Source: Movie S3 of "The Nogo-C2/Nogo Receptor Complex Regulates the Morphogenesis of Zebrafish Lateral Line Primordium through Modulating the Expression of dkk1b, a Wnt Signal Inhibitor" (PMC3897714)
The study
The authors inject zebrafish embryos with morpholinos to knock down components of Nogo/Nogo receptor signalling, and examine the posterior lateral line (PLL) primordium, a cell cluster that in normal embryos travels towards the tail and deposits groups of cells that become neuromasts (water-flow sense organs).

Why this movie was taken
It shows one living embryo injected with a morpholino against TROY, a Nogo co-receptor; companion movies show a control-morpholino embryo and other knockdowns. The line is CldnB::lynEGFP, used to make the PLL primordium visible in green (EGFP). The embryo was anaesthetised in tricaine and embedded in low-melting agarose. Single panel, green channel only, with no labels, clock or scale bar. Recording started at 28 h post-fertilization. The methods give z-stacks every 30 min over 15 h, but the file has about 54 distinct images, so the interval and duration of this movie are unsure.

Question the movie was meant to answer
How do the position, shape and size of the PLL primordium behave over time in a TROY knockdown embryo?

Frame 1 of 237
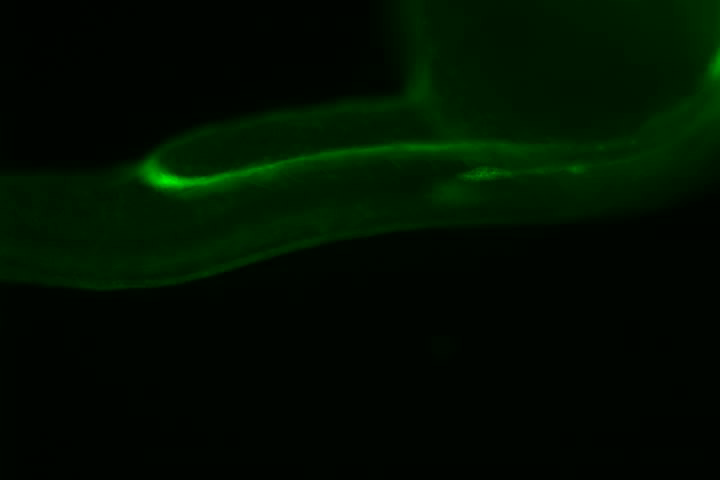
The posterior lateral line primordium is a cohesive epithelial cluster that normally crawls under the skin from near the ear to the tail tip. From other work, its leading cells follow Cxcl12a through Cxcr4b, Cxcr7b at the rear removes the ligand to keep a local gradient, and Fgf signalling organises trailing cells into rosettes that are left behind as proneuromasts. TROY partners with the Nogo receptor in neurons, and this embryo tests whether the primordium's migration and integrity also depend on it.

The embryo is seen from the side, so the trunk, yolk ball and yolk extension lie in profile. The primordium is probably the small, grainy, tapered patch on the flank beside the rear of the yolk ball, since membrane-tethered EGFP outlines its packed cells. A thin strand runs from it toward the head, with a small bright knot that could be trailing or deposited cells. A blurred patch nearby may be the opposite-side primordium.

The brightest structure, the line along the yolk extension curving to the cloaca, is most likely pronephric duct, whose membranes this transgene also labels (PMC6131511). At about 28 h the front is just short of the yolk extension, close to where the companion control's primordium starts, so there is no clear head-start deficit. The cluster is narrower than the control's, though.

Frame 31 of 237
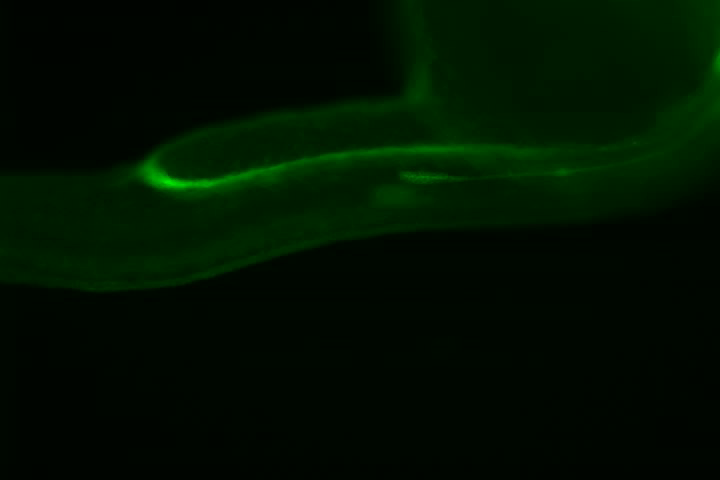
The primordium is migrating tailward as a single group, so TROY knockdown has not stopped it from moving. It has advanced by about its own length along the flank, from beside the rear of the yolk ball to alongside the start of the yolk extension. The pronephric duct and cloaca stayed in place, so this is crawling rather than embryo drift. The blurred patch advanced in step, which supports its being the opposite-side primordium.

The cluster's leading end has changed from pointed to blunter, while its rear narrows into a longer strand. The small knot behind shifted only slightly tailward, so the gap between them widened. Leading cells are probably reading the Cxcl12a track. In other work followers also crawl with their own protrusions (PMC7688310), so the drawn-out rear could be slower cells as much as cells towed by adhesion, some perhaps left behind as a thin interneuromast chain. The knot could be a small deposited group, but no rosette is resolved. Over the same number of stored images the companion control's primordium covers no more ground, so nothing here suggests slowing, provided both embryos were recorded at the same interval.

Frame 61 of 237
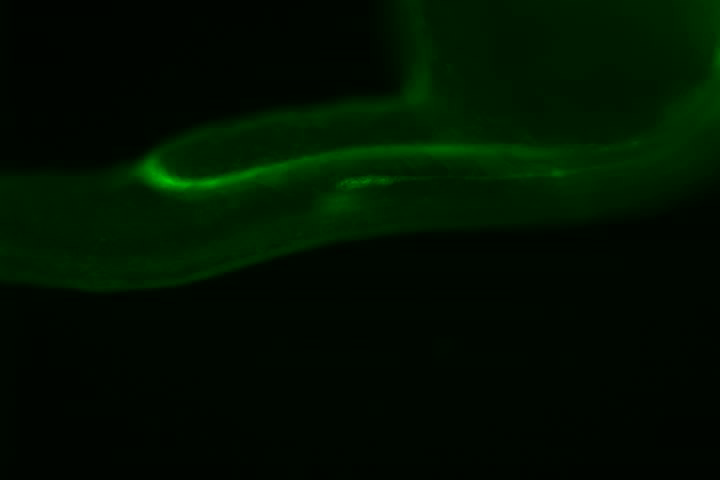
The primordium keeps crawling tailward as one connected group, so TROY knockdown still leaves directed collective migration working. It has moved roughly another body length along the yolk extension, while the duct and cloaca stayed put. The opposite-side primordium advanced alongside it, so both sides are still being guided.

The cluster changed shape as it went: its tapered rear drew in to give a short, compact oval, then the group stretched into a longer, thinner, slightly wavy band. Probably trailing cells caught up first, then leaders pulled ahead, with cell–cell adhesion holding them together. Unequal pulling among weakly organised cells could give the same shape. Each image is held for several frames, so the apparent jumps do not show that migration pauses.

The knot barely moved, which supports its being deposited cells. The strand linking it to the primordium has lengthened and thinned, probably as a chain of trailing cells, and no new cluster has been left along it. That is not yet abnormal, since the companion control's second cluster separates only around the middle of the yolk extension. The primordium is already small, with roughly half to three-quarters of the control's outlined area relative to trunk depth, but one embryo of each cannot establish a TROY effect.

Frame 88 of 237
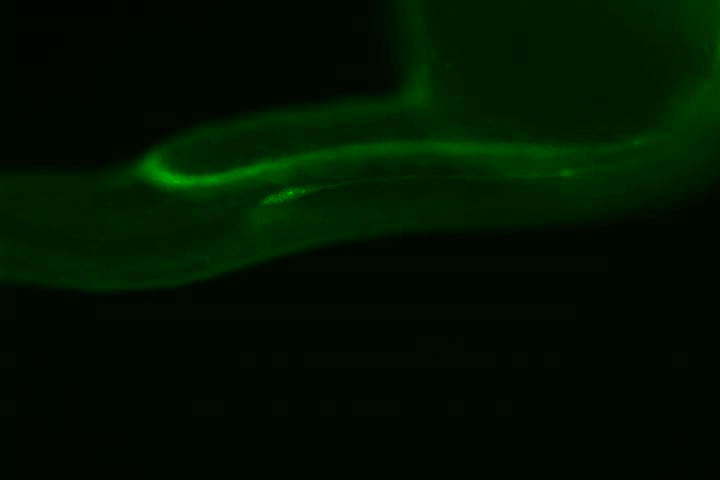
The primordium continues tailward as one connected group, now past the middle of the yolk extension after covering more than its own length. Its path angles away from the pronephric duct, which has stayed in place, so the leading cells are probably following the horizontal myoseptum. In other work this is the normal Cxcl12a track, and primordia that lose it can stray along the pronephros. TROY knockdown has therefore not visibly misrouted this one. The blurred opposite-side patch keeps pace.

The thin, wavy band first shortened into a compact oval, then lengthened into a tapered spindle. The earlier stretching was thus reversible, as expected if leaders and followers advance unevenly but stay adherent. A bright point within the spindle could be concentrated apical membrane in a rosette, or a single rounded cell; the resolution cannot decide.

The trailing strand lengthens and dims, probably as a sparse cell chain, with no new cluster along it. The knot shifts slightly headward, so it is not following the primordium.

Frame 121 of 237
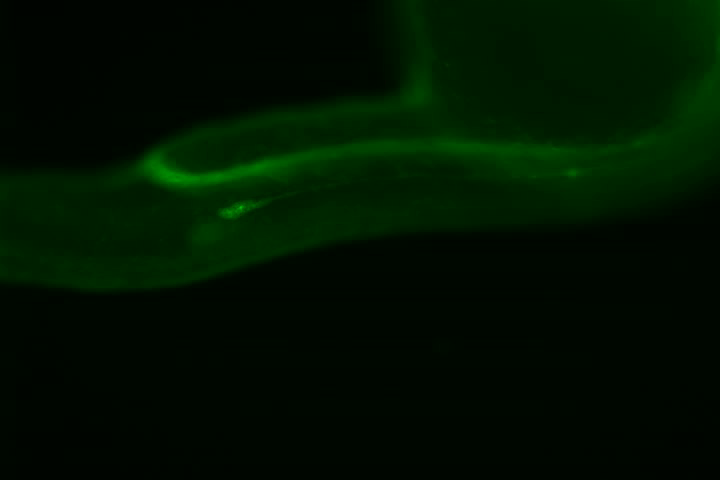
The primordium keeps migrating as one connected group, advancing a little less than its own length along the rear part of the yolk extension, toward the level of the cloaca. Its path still diverges from the pronephric duct, so TROY knockdown has not visibly cost it its guidance cue.

The spindle first lengthened, with a stretched rear, then became comet-shaped: the leading end is now blunt and rounded, and the trailing end tapers into the thin strand. Probably the front cells bunched while adherent followers were drawn along behind, and the group advanced less during this bunching. A bright point persists near mid-body in every image of this stretch, which favours a stable apical focus, perhaps of a rosette, over a transient rounded cell.

The opposite-side patch has become rounder and moved slightly further ahead, so the two primordia probably advance independently. The primordium has now passed the middle of the yolk extension, where the companion control leaves its second cluster, yet no cluster lies on the strand here. In other work the second neuromast also settles at about this level, near somite 14 (PMC1847803). A deposition step therefore seems to have been missed or delayed, although one embryo cannot tie this to TROY loss. The knot's further slight headward shift probably reflects trunk growth or movement rather than cell crawling.

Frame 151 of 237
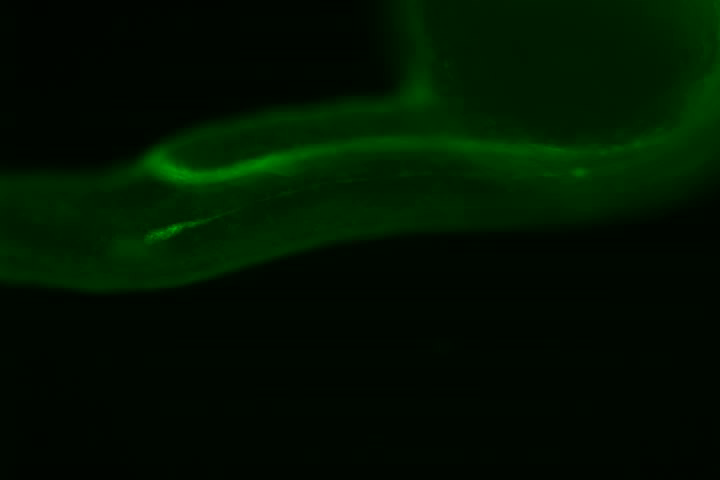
The primordium advances a little more than one body length, bringing its front to roughly the level of the cloaca. It is no faster overall than before, since this stretch holds one more image step than the last. Its steps start short while the cells are bunched and lengthen as the group stretches out, so bunching may cost it forward speed. Both primordia advance together while the duct shifts only slightly headward, so guidance along the trunk still works under TROY knockdown.

The group first drew up into a short, humped body with a narrow tip angled away from the duct, then straightened into a spindle, and now trails a long, tapering rear. Probably leaders extended first and followers came into line. The earlier bright point persists through these shapes, and a second one now accompanies it closer to the front. Such lasting points are what apical foci of rosettes should give. The companion control's larger primordium carries three or four at a comparable position, so this one may contain fewer rosettes.

Behind it, the strand reads as a faint, broken line of dashes reaching back towards the knot, as expected of sparse, stretched interneuromast cells. It looks almost interrupted just behind the tapered rear, though dim signal could hide a link. Still no new cluster lies along the yolk extension, whereas the control has left one by this position.

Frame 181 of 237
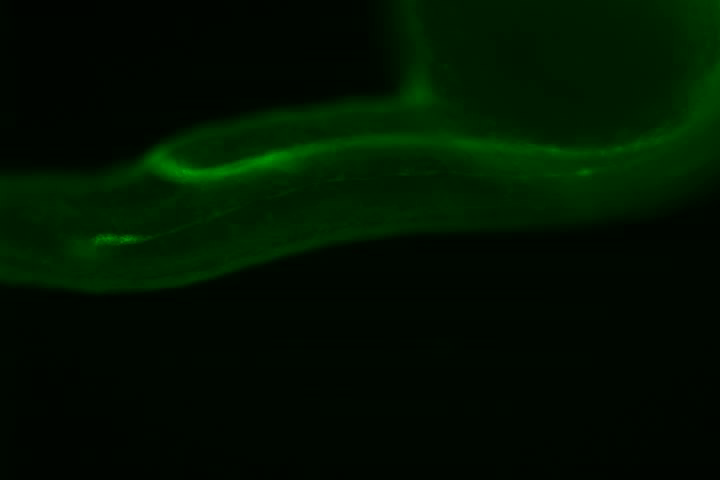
The primordium crosses from trunk into tail, passing the level of the cloaca and advancing about one body length as a single group under TROY knockdown. Its front turns first: the leading cells align with the tail axis while the rear still points along the old oblique path, leaving the cluster briefly bent. The rear then follows and draws in, giving a straight band with a blunt front. This front-to-back order fits leaders reading a local track, probably Cxcl12a, and steering adherent followers.

The gap to the opposite-side patch first widens, then narrows slightly. The two sides may advance unevenly, but the patch is blurred and the viewing angle changes where the trunk bends.

Two bright points remain within the group, one in its front half and one behind, probably two apical foci still travelling together. A thin strand now runs unbroken from the rear. Farther back, its dashes hold position, as expected of cells left behind. No new cluster has been deposited. The outlined body is no smaller than it was along the yolk extension, so there is no sign that the group is losing cells as it leaves the trunk.

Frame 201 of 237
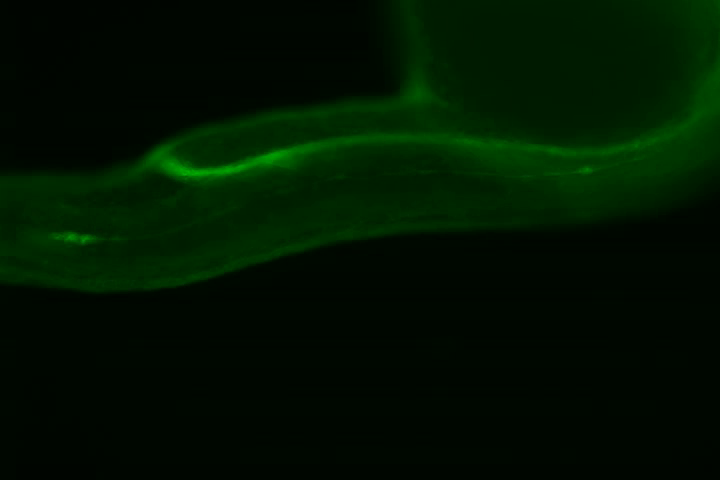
The primordium advances a little less than one body length along the tail axis, still as one connected group, so TROY knockdown has not halted migration beyond the trunk. After its turn it keeps a straight course, suggesting that the leaders remain on their guidance track, probably Cxcl12a along the myoseptum.

The narrow band shortens without clearly widening, then becomes slightly kinked, with brighter membrane toward its rear half. Probably followers close up on the leaders before the group stretches again. Two bright points persist, one near the middle and one nearer the rear, so the rear brightness is more likely a lasting apical focus than a chance crowding of cells, although no rosette is resolved.

The opposite-side patch is merging with the front and is hard to tell apart, so this primordium has probably drawn almost level with it, or the changed viewing angle has overlaid them.

The strand dims just behind the rear, and still no new cluster is deposited. The knot stays put, with a thin process now clearer on its head side, perhaps more interneuromast chain.

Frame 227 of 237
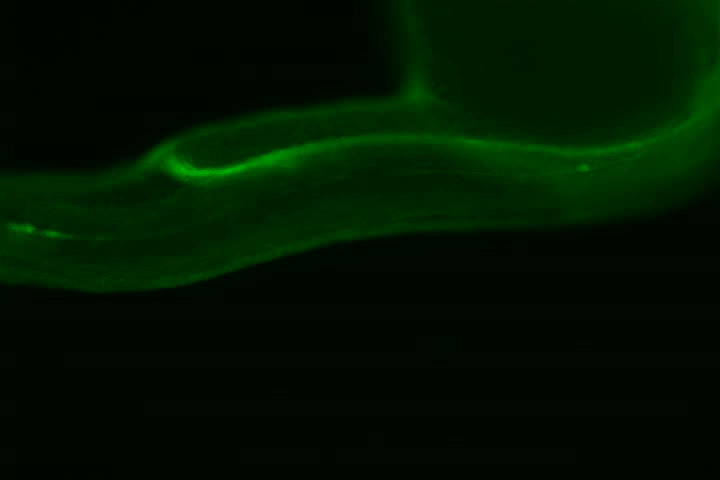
The primordium keeps crawling along the tail but stretches out, and its cells separate into two linked groups. Its front advances a little less than one body length while its rear covers less ground, so the single band lengthens. A narrow waist forms first, then thins to a fine bridge between a rounded front group and a tapered rear group. Each group carries one of the two bright points, whose spacing nearly doubles at first and then holds.

This is the clearest sign so far that a trailing group, probably built around its own apical focus, may be readying for deposition. In other work, about 20 trailing cells progressively slow before they settle (PMC1847803). The companion control's primordium likewise stretches into a chain with a narrow rear group just past the cloaca, so this shape alone need not mean that TROY loss has weakened cohesion. However, the rear group is still moving tailward and no rosette is resolved, so it has not been deposited. Earlier stretches reversed, and followers could yet catch up.

The front veers slightly ventrally, probably following the tail's curve. A faint blur beneath it fits the opposite-side primordium now being level. The trailing strand persists without new clusters, and the knot stays behind.

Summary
The posterior lateral line primordium is a cohesive epithelial group that crawls tailward under the skin. In other work, leading cells follow Cxcl12a through Cxcr4b, followers also crawl (PMC7688310), and Fgf-organised trailing cells form rosettes that are deposited as proneuromasts.

In this TROY knockdown embryo, the primordium starts beside the rear of the yolk ball (frame 1), reaches the yolk extension (frames 31–61), draws level with the cloaca by about frame 151 and is in the tail by frames 181–227. The file holds 19 evenly spaced images, about nine hours if each is 30 min apart, which is unconfirmed. The group moves roughly half its length per image, least while bunched around frames 111–136. It diverges from the nearly stationary pronephric duct and turns front-first onto the tail axis, as expected of leaders steering adherent followers.

The cluster repeatedly shortens and stretches. A thin strand, probably interneuromast cells, stays behind, but no new cluster is deposited. One, then two, lasting bright points probably mark apical foci. By frame 227 the primordium forms two groups, each with one point, joined by a narrow bridge.

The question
The movie answers in part, helped by the companion control. Position is clear: the primordium travels tailward throughout along one consistent path, without stalling or visible misrouting (frames 1, 61, 121, 181, 227). It covers at least as much ground per image as the control, so migration is not visibly slowed if the intervals match.

Shape varies: it is tapered at frame 1, a thin wavy band at 61, comet-shaped at 121, a straight band at 181 and two linked groups at 227. It remains connected throughout.

Size is small but steady. The outlined area fluctuates without progressive loss, at roughly half to three-quarters of the control's relative to trunk depth, and the group is also narrower. It is small from the start, so cells were not lost during the movie. Cells cannot be counted, a flat view hides depth, and one embryo per condition cannot prove that TROY knockdown is the cause.

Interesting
1. No new cluster appears between the knot and the primordium, although the strand reaches about 1.8 yolk-extension lengths. The control leaves a second cluster after about 0.7, and the p75 and Nogo-C2/NgRH1a embryos also leave one. TROY loss may leave too few cells, or impair rosette maturation; only one or two bright points are seen, against three or four in the control. I am confident of the absence, but unsure of the cause. Test by counting cells, rosettes and deposits in many controls, knockdowns and mutants, with Fgf reporters, and attempting RNA rescue.

2. The late two-group shape (frame 227) is probably the start of a delayed deposition, since each group keeps its own bright point and the control stretches similarly just past the cloaca. Weakened cohesion or a reversible stretch remains possible. Longer, faster confocal imaging with nuclear and apical markers, plus cadherin staining, would distinguish these.

3. Migration and deposition seem separable here: a small primordium travels normally yet leaves nothing along the yolk extension. If this holds in more embryos, TROY would matter more for building or supplying the cluster than for guidance. My confidence is low. Measuring proliferation and cell number before 28 h would test it.

